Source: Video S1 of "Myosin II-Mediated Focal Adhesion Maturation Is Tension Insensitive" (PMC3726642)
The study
The authors film cultured U2OS human osteosarcoma cells on soft, fibronectin-coated polyacrylamide gels (shear modulus 2.8 kPa) containing far-red fluorescent beads. They vary myosin II activity with a Rho-kinase inhibitor and follow focal adhesions, actin and the forces cells exert on the gel.

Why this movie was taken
It is the untreated reference, labelled "Wildtype", with no inhibitor. One cell is shown in three side-by-side panels. Left: GFP-actin, in grey. Middle: mApple-paxillin, a focal adhesion protein, in grey. Right: heatmap of traction stress magnitude, calculated from bead displacements in the gel; blue is low and dark red is high, with a colour bar in Pa (marked 40 to 200). Live spinning-disk confocal imaging, 60x objective, 37°C. The printed clock is in min:sec and runs from 00:00 to 25:00 over 51 frames, so about 30 s per frame. Scale bar 20 µm.

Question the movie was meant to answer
In an untreated cell, how do actin organisation, paxillin-marked adhesions and traction stress behave over time, and how do they relate to each other in space?

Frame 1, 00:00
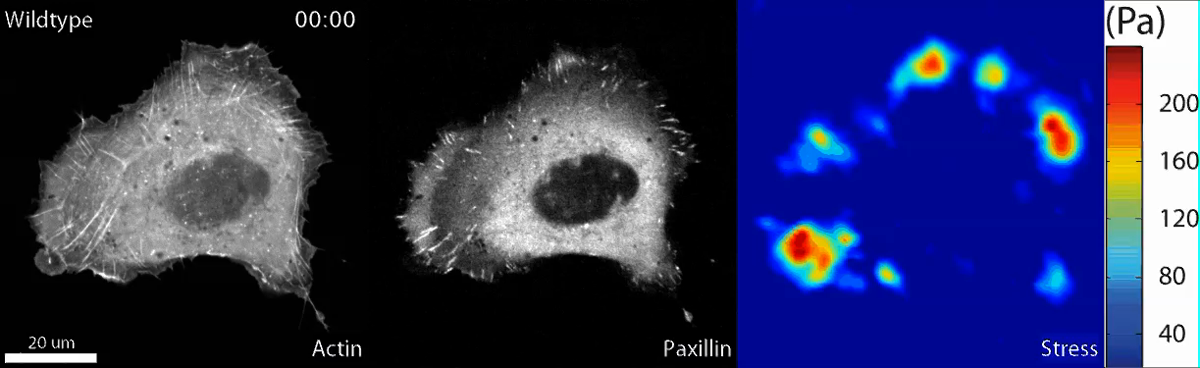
This U2OS cell is spread and under tension, pulling inward on its gel from a few patches near its edge. In such cells, integrins bind fibronectin outside and connect through adaptor proteins, including paxillin, to actin inside. Myosin II slides actin filaments together, and the resulting tension reaches the gel through these adhesions. With no inhibitor here, Rho-kinase should be keeping myosin II active, so the movie sets the baseline for how actin, adhesions and force vary together.

GFP-actin shows thick bundles crossing the broad lobe beside the nucleus and finer fibres running to the margin. Paxillin marks short, elongated adhesions, mostly near the edge and pointing roughly inward, as expected of plaques aligned with the pull; its diffuse cytoplasmic signal is probably unbound protein. Stress exceeds 200 Pa in the adhesion-rich lobe and on the opposite flank, with another strong patch at the far margin, but is near baseline under the nucleus, where inward pulls largely balance. The smooth concave edge has few adhesions and little stress along its middle, suggesting that tension there passes to its corners. Stress patches are broader than single adhesions because bead-based reconstruction blurs them, so each probably pools several. One frame cannot show whether adhesions are growing or turning over.

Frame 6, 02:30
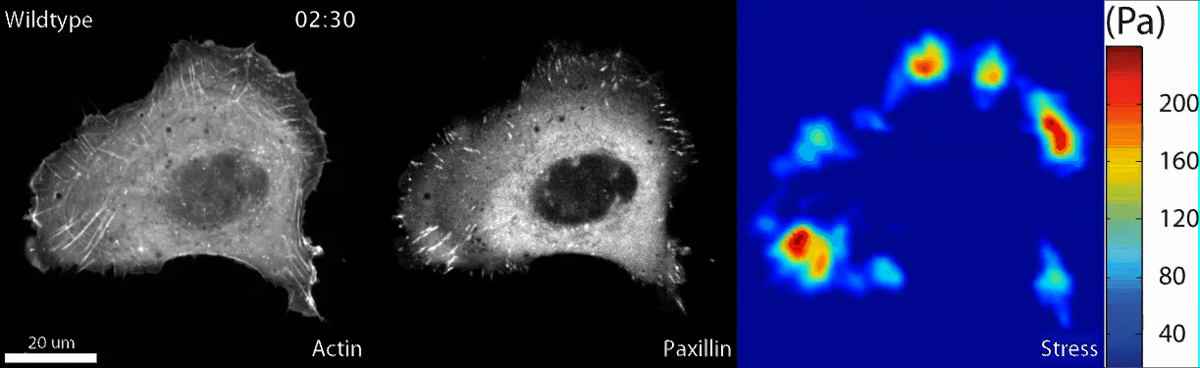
The cell remodels its edge within tens of seconds while its main contractile anchors barely move. At the broad lobe, rounded bulges give way by 01:00 to a thin, actin-rimmed sheet, whose tip brightens to 02:00 and then partly dims. The bulges may be blebs, pushed out by cortical tension, and the sheet probably reflects actin polymerisation. Beside the tail, another bulge swells and shrinks back into bright actin clumps, while the upper flank spreads into a smoother margin.

The strongest stress patches stay put, and paxillin still marks elongated adhesions in the lobe, so protrusion alone does not relocate force. Smaller sites are less steady. A minor peak at the lobe's innermost adhesion streaks dips at 01:30, returns to nearly 190 Pa at 02:00 and drops below 90 Pa by 02:30, while the paxillin streaks there fade only gradually. Load can therefore leave a site faster than paxillin does, perhaps through loss of tension in the bundle or slipping of its link to the adhesion. The thick bundles persist, but their inner ends fade and the kinked connection toward the upper edge weakens, through disassembly or a shift out of the confocal plane. Stress also falls at a patch near the concave edge and on the upper lobe, and rises modestly at the tail corner.

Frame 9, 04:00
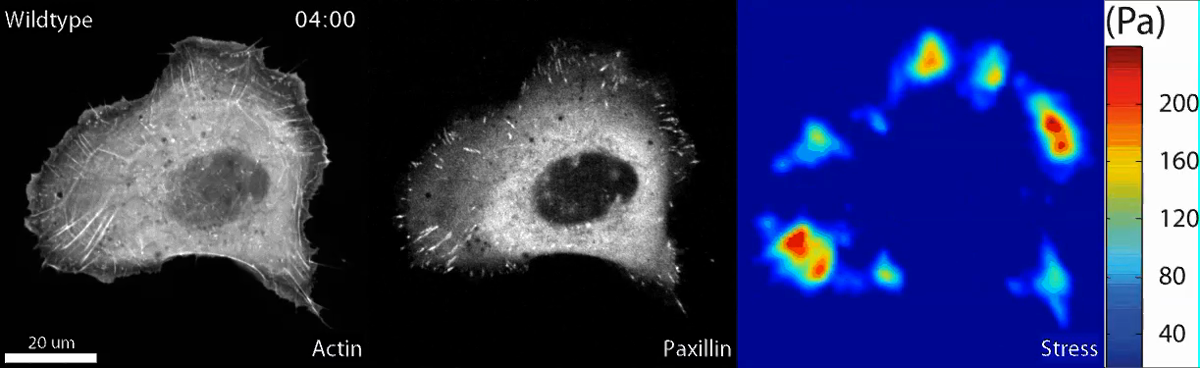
The cell keeps renewing its margin around long-lived anchors. Beside the tail, the bright actin clumps shrink and are nearly gone by 04:00, consistent with a collapsed bulge being reabsorbed as its cortical actin disassembles. Meanwhile thin sheets spread along the lower lobe and around the tail, and the lobe's tip pushes out again by 04:00, probably driven by actin polymerisation. The opposite flank bulges at 03:00-03:30 and pulls back slightly by 04:00, leaving short spikes that may be retraction fibres.

Paxillin still marks the lobe's elongated adhesions, the thick bundles ending there persist, and stress stays above 200 Pa both there and on the flank, even as the flank's edge shifts. Force is therefore held by established adhesions more than by the advancing rim. The uppermost patch slips by only about 10%, to near 190 Pa, with no obvious change in its adhesions, and the patch on the nearby shoulder changes little. Such a small change cannot be separated from ordinary fluctuation. The concave-edge patch recovers from about 90 to over 140 Pa, and tail stress dips at 03:30 and partly recovers, so both sites can gain and lose load within minutes. The actin cable along the concave edge stays continuous with little stress beneath its middle, supporting the idea that it passes tension to its ends.

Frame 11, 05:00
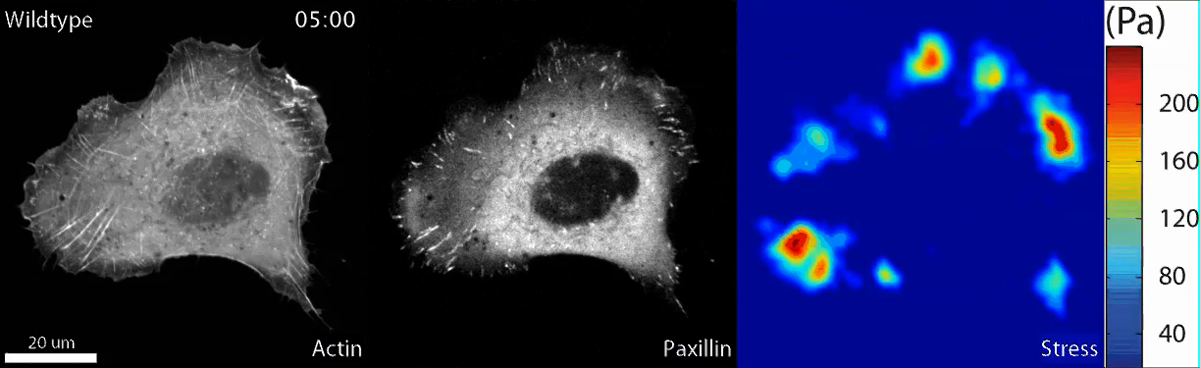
The cell starts a burst of actin remodelling at the upper shoulder of the flank opposite the lobe. Bright actin appears at the rim by 04:30 and becomes dense, folded patches behind a rounded sheet by 05:00. This is probably a ruffle, with new polymerisation folding back the margin, though a collapsing bleb could look similar. Lower on the same flank the edge pulls in and leaves fine spikes, so neighbouring stretches of margin behave independently.

Just below the ruffle, the flank's paired stress peaks merge into one above 200 Pa over the elongated paxillin adhesions, not at the brightest actin. Dense actin alone therefore does not mean strong traction; filaments must be coupled to adhesions and under contractile load. The uppermost patch rises at 04:30 and partly relaxes by 05:00 while its adhesions stay put, so its earlier weakening was probably a reversible tension fluctuation, not a prelude to disassembly. The lobe's bundles, adhesions and stress persist as its tip advances slightly, while the tail's stress contracts to a smaller patch as the sheet around it narrows.

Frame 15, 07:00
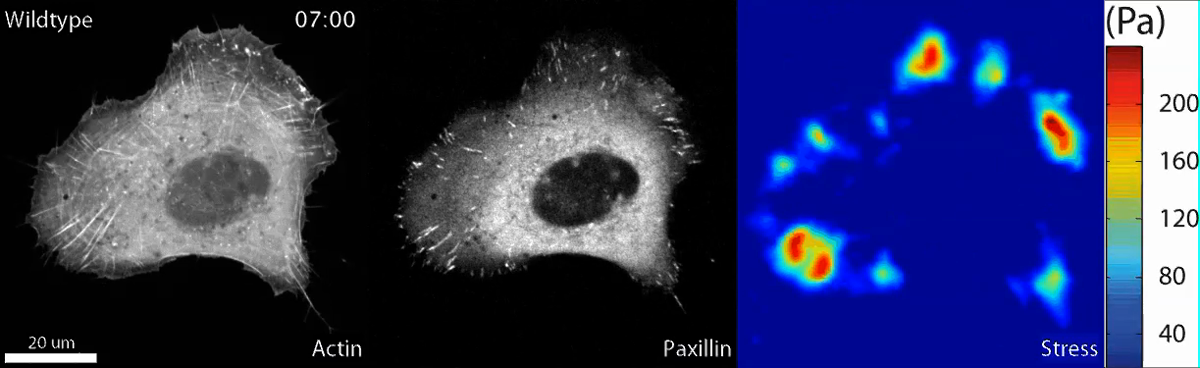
The cell clears the actin burst at its shoulder and replaces it with a flatter sheet. At 05:30 a smooth, rounded bulge swells out beyond the dense actin; it then flattens and the clumps shrink, leaving scattered puncta by 07:00. The rounded form makes a pressure-driven bleb more plausible than my earlier note allowed, though a folding ruffle could also fit. Diffuse paxillin haze there at 05:30-06:30 probably reflects thicker cytoplasm, not adhesion assembly.

From 06:00 the upper margin advances and largely fills the notch beside the shoulder, probably by actin polymerisation. A row of actin puncta appears behind it at 07:00, perhaps small ruffles or remnants of the older edge. Straight bundles remain where the clumps cleared.

Flank stress stays above 200 Pa throughout, further evidence that it does not depend on the transient actin. The lobe's weaker peak strengthens to about 215 Pa without clear adhesion rearrangement, suggesting changing load on existing anchors. At the outer part of the upper lobe a separate small stress patch rises from about 85 to over 120 Pa over paxillin-marked adhesions, so the cell can also load a formerly weak site within two minutes. Tail stress dips to about 95 Pa and then climbs to 140 Pa, above any earlier value: its contraction was reversible, and the tail is now gaining load.

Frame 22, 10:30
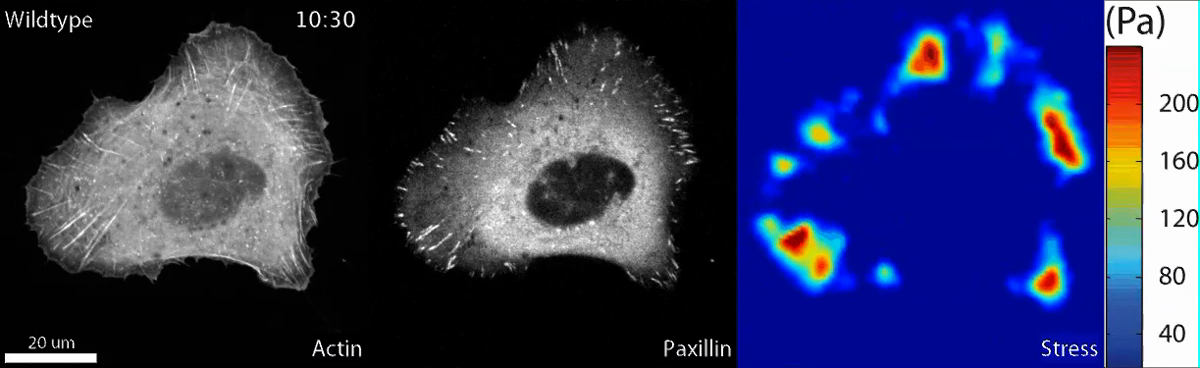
The cell turns its tail into a strong anchor while it smooths its upper margin. Tail stress climbs from about 140 Pa at 07:00 to about 180 Pa by 08:00-09:00 and exceeds 220 Pa at 10:30. Most of that rise happens while the long thin actin fibre beyond the tail is still bright, so the gain does not depend on losing it. The fibre dims only at 10:30 and remains faintly visible, so it has probably moved partly out of focus or thinned, and its part in bearing load cannot be judged.

At the upper margin, the actin puncta flare once more at the rim at 08:30-09:00 and clear, and the edge is smooth by 10:30, with small paxillin-marked adhesions close to it. The shoulder's total traction does not grow: its inner peak falls from about 160-175 Pa to 110 Pa, while an outer peak near 140 Pa appears only at 10:30. Load therefore seems to shift outward, perhaps as newer adhesions couple to actin, without a net gain.

Flank stress lengthens along the edge, the outer patch of the upper lobe strengthens to over 170 Pa, and at 10:30 stress extends toward the lobe's tip. All three signals change more between 10:00 and 10:30 than over any other step in this interval, so a focus shift or an unrecorded delay may exaggerate how sudden the last changes are.

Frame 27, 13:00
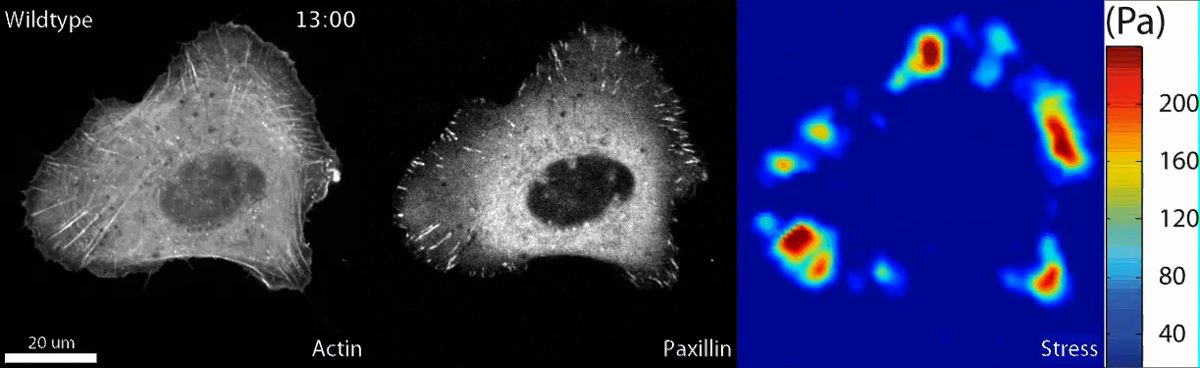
The cell pushes out a new protrusion low on the flank opposite the lobe without adding comparable traction there. A rounded bulge swells at 11:30, extends through 12:00 and becomes irregular by 12:30, with actin puncta inside it; bright actin clumps gather at its tip at 13:00. This resembles the earlier shoulder event and probably reflects a bleb acquiring a contractile cortex or a sheet folding into a ruffle. Its faint paxillin haze could be thick cytoplasm, but a discrete paxillin spot at its base looks like an adhesion, and stress there stays at baseline. A paxillin-marked plaque can thus carry too little load to detect. The established flank patch just above remains over 200 Pa.

The lobe's main stress peak intensifies and its inner peak holds near 200 Pa as the outermost tip falls from about 140 to below 100 Pa, so tension appears to concentrate on anchors where thick bundles meet elongated adhesions. The tail stays steady near 220 Pa, confirming it as a strong anchor. The shoulder's outer peak falls to about 100-115 Pa and its inner peak to about 85 Pa, so the adhesions behind the new upper margin bear only modest, unsteady force.

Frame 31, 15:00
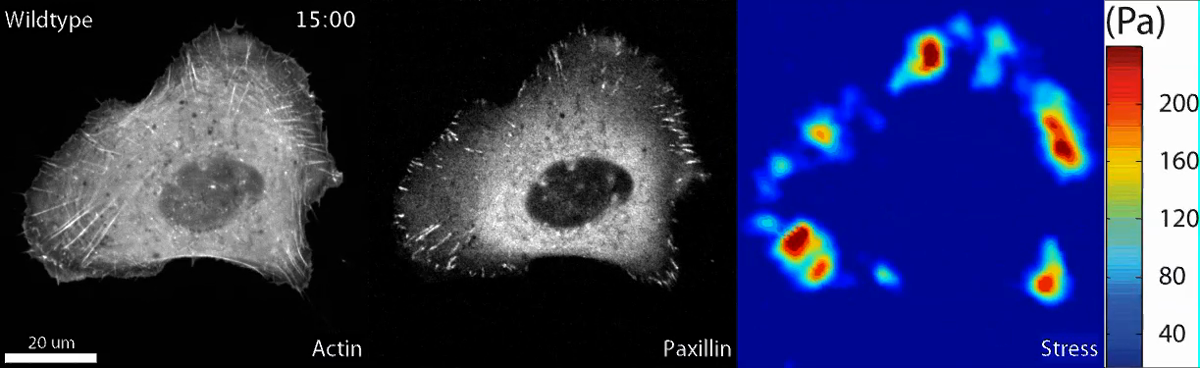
The cell takes back most of the low flank protrusion without having made it a major anchor. Its bright actin tip persists at 13:30, gives way to a small rounded bulge at 14:00 and then clumps again before shrinking to a stub by 15:00. Such cycles fit a bleb rebuilding its cortex and being drawn in, perhaps re-blebbing once, though a small ruffle remains possible. Stress there stays near baseline.

Meanwhile the lobe's lower corner, just outside its strongest anchor, pushes out a smooth, actin-rimmed sheet at 14:00. Bright clumps form behind its edge at 14:30, and by 15:00 the edge is spiky. The adjacent main anchor stays above 200 Pa and the inner peak near it, so a large protrusion can form beside loaded adhesions without unloading them.

Short inward-running actin fibres become more distinct beside the flank's paxillin-marked adhesions, yet the stress patch splits into two peaks and its upper part weakens slightly. Fibre visibility therefore does not report load directly; the cell-wide actin brightening after 13:30 is probably display rescaling.

The outer patch on the upper lobe reaches about 200 Pa at 13:30-14:00, then falls to about 110 Pa by 15:00, while the neighbouring inner patch holds. The uppermost and tail anchors remain above 200 Pa, so tension varies locally within a stable overall pattern.

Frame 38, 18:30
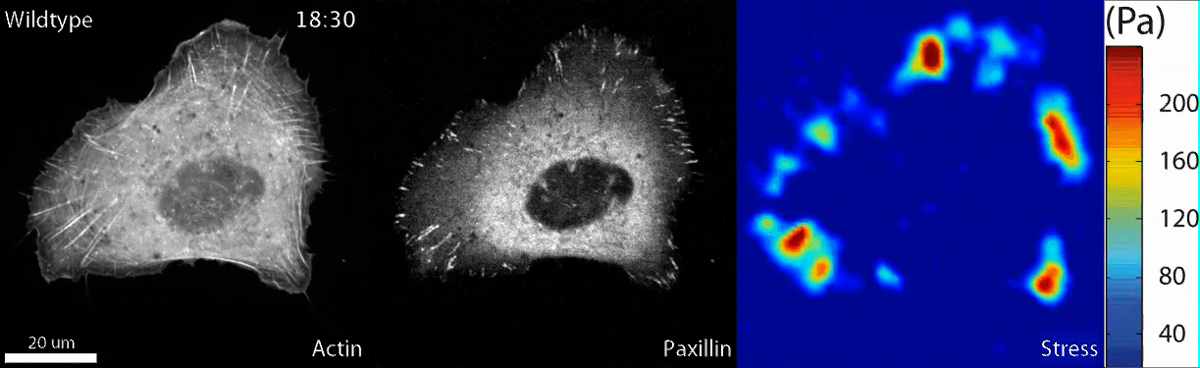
The cell re-spreads its low flank stub before withdrawing it, and lets tension sag in parts of the lobe while its anchors persist. From 15:30 the stub broadens into a smooth wedge with diffuse paxillin, probably thicker cytoplasm; after about 17:00 it draws in, leaving only a low remnant with fine spikes by 18:30. The discrete paxillin spot at its base persists throughout, with stress still at baseline, so this protrusion never matured into a load-bearing site. Actin fibres running along the flank toward the tail become clearer, perhaps as remaining cortical actin is bundled under tension, though a focus change could also reveal them. Around the lobe's lower corner, the sheet spreads and withdraws through 16:30, leaving actin clumps and spikes.

The lobe's inner peak rises to about 230 Pa at 15:30, falls to roughly 175 Pa by 17:30 and partly recovers to 195 Pa, with little change in the paxillin of its elongated adhesion. Its main peak shrinks but stays above 200 Pa. The inner upper-lobe patch declines unevenly to about 140 Pa. Plaque presence therefore does not set load; local myosin activity or coupling probably does. The flank's two peaks fluctuate and are nearly joined by 18:30, so their separation is not a lasting division. Tail stress stays above 210 Pa.

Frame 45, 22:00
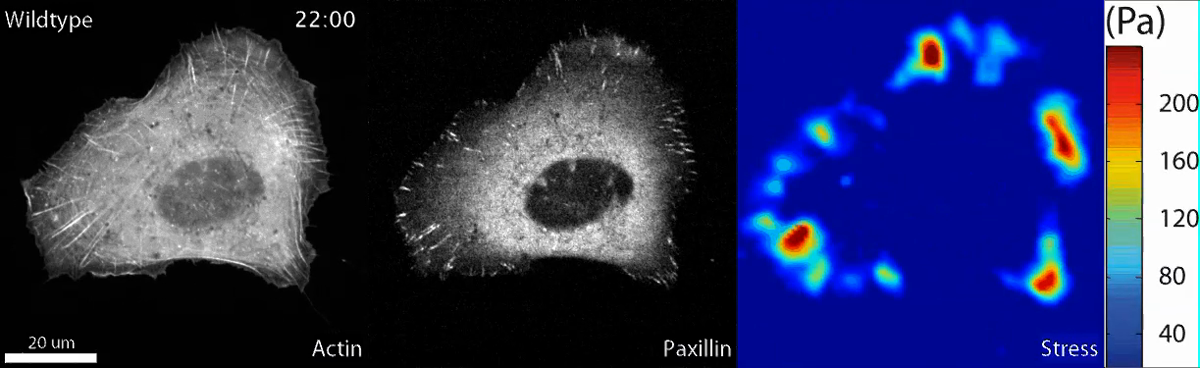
The cell partly unloads one adhesion of its lobe and then sends a protrusion sliding along the lobe's margin, while the neighbouring main anchor holds. The lobe's inner peak drops from about 210 Pa at 19:00 to 130 Pa at 19:30 and about 110 Pa at 20:00, then stays near 110-130 Pa. The elongated adhesion beneath it shrinks in the same step, losing about a third of its paxillin without visibly sliding, whereas paxillin at the main anchor is steady. Loss of tension could have let the plaque shrink, or partial disassembly could have dropped the load; 30 s sampling cannot say which came first. Bright actin folds up at the lobe's nearby lower corner at 19:30-20:00, so edge remodelling may have contributed.

From 20:30 a narrow, actin-rimmed protrusion on the lobe's outer edge moves sideways along the margin, toward the upper lobe, by roughly 12 µm in 90 s. Its progress as neighbouring stretches advance and withdraw suggests a travelling wave of polymerisation; protrusions travelling along the cell perimeter are known in other cells (PMC3914813). A second bright rim spreads along the lobe's lower edge from 21:00, and the concave-edge patch beside it jumps to about 165 Pa at 21:30 and partly relaxes.

Actin also flares at the upper apex at 19:30-20:00 and clears by 21:00. The flank, tail and uppermost anchors still exceed 200 Pa, and stress extends from the tail a short way up toward the flank.

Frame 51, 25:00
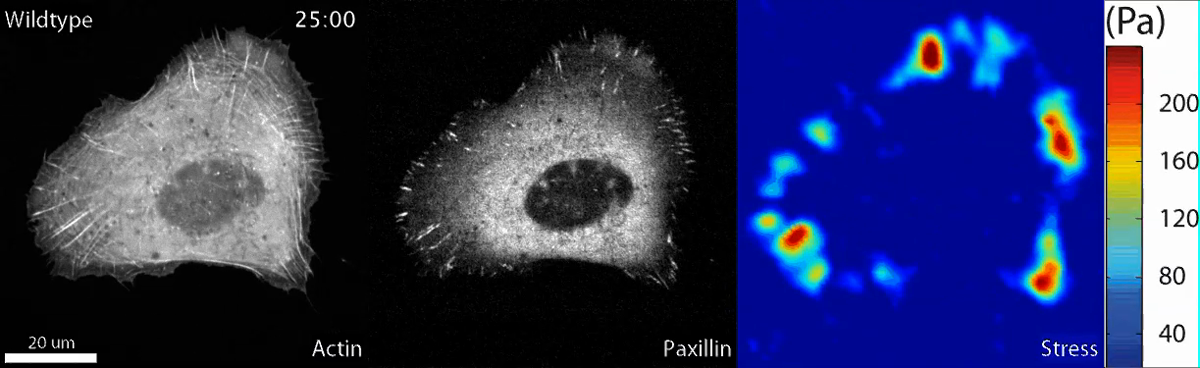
The cell's travelling protrusion runs out along the upper lobe while load keeps shifting among nearby anchors. The actin-rimmed point moves on until about 23:30, shrinking as it goes, so it has covered about 15 µm of margin since 20:30, near 5 µm per minute. Behind it the edge withdraws by about 2 µm and becomes blunter and spiky. Stress at the outer patch behind it falls from 163 to 130 Pa and then rises to about 170 Pa once the front has passed. The protrusion was therefore dispensable for traction there; the retained paxillin-marked adhesions probably carry the pull, though retraction may also have added tension to them.

The lobe's inner peak slowly recovers to about 150 Pa, while its shrunken adhesion does not regain paxillin, so load can return without plaque regrowth. The concave-edge patch falls to about 90 Pa by 23:30, jumps to 154 Pa at 24:30 and falls again. Because it rises as the inner peak also rises, a simple exchange of load between the two is not supported. The main lobe peak fluctuates but stays above 200 Pa, and the tail dips slightly at 22:30 before returning to about 230 Pa.

Across the movie, this untreated cell keeps its strongest traction near peripheral adhesions and their actin bundles while its margin remodels and load drifts from lobe to tail. Adhesion position tells roughly where the cell pulls; paxillin or actin brightness alone does not tell how hard.

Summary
This U2OS cell behaves as a contractile network held at a few peripheral anchors. Myosin II, kept active by Rho-kinase in cells like this, probably tensions the actin bundles, and paxillin-marked adhesions pass that pull to the gel. The uppermost, flank and lobe anchors persist for 25 minutes, and the lobe's main peak stays above 200 Pa. Meanwhile the margin turns over within minutes. Actin bursts at the shoulder at 04:30-05:00 and clears by 07:00; a low flank protrusion grows from 11:30, re-spreads at 15:30 and is mostly withdrawn by 18:30; and from 20:30 a protrusion slides about 15 µm along the lobe's edge. Load drifts between anchors: the tail rises from about 90 to over 220 Pa by 10:30 and stays high, the lobe's mapped traction falls by about a quarter, the flank peaks around 11:00-15:00, and the mapped total varies by only about 25%. The upper margin's newer adhesions carry only about 85-110 Pa at the end.

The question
The movie answers this partly. Spatially it is clear: strong stress lies near peripheral paxillin-marked adhesions, often where actin bundles end, and is near baseline beneath the nucleus. The converse fails: a distinct paxillin spot low on the flank stays at baseline stress from 10:30 to 18:30. Over time, the anchors outlast the margin's protrusions, while their stress fluctuates within minutes. Bright protrusive actin at 05:00 and 13:00 shows that actin need not mean strong traction; another cell from the same study, in 10 µM Rho-kinase inhibitor, keeps an actin-rimmed edge with almost no measurable stress. Paxillin and load are loosely coupled: the lobe's inner peak falls at 19:00-20:00 as its adhesion loses about a third of its paxillin, but falls at 15:30-17:30, and partly recovers later, with little paxillin change. Stress maps blur neighbouring adhesions and cut off near 240 Pa, and focus varies, notably at 10:00-10:30. One untreated cell without a myosin marker cannot establish cause.

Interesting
1. The lobe's inner peak drops by about 100 Pa between 19:00 and 20:00 as its adhesion shrinks in place. Either tension fell and the plaque shrank, or partial disassembly dropped the load. I am confident of both changes but not of their order. Faster imaging of myosin light chain, paxillin and a vinculin tension sensor could separate these.

2. A narrow protrusion travels along the lobe's margin at about 5 µm per minute from 20:30 to 23:30, and stress at the adhesions behind it rises after it passes. Travelling protrusions are known in other cells (PMC3914813), but whether this one adds load is speculative. Marking Arp2/3 or WAVE together with traction maps across several waves would test it.

3. The tail becomes a strong anchor and stress later extends up from it toward the flank, where actin fibres become clearer. The cell may be building a tensile link between flank and tail. The stress rise is clear, but it precedes the clearer fibres and focus may reveal them. Laser-cutting those fibres while measuring traction at both ends would test it.

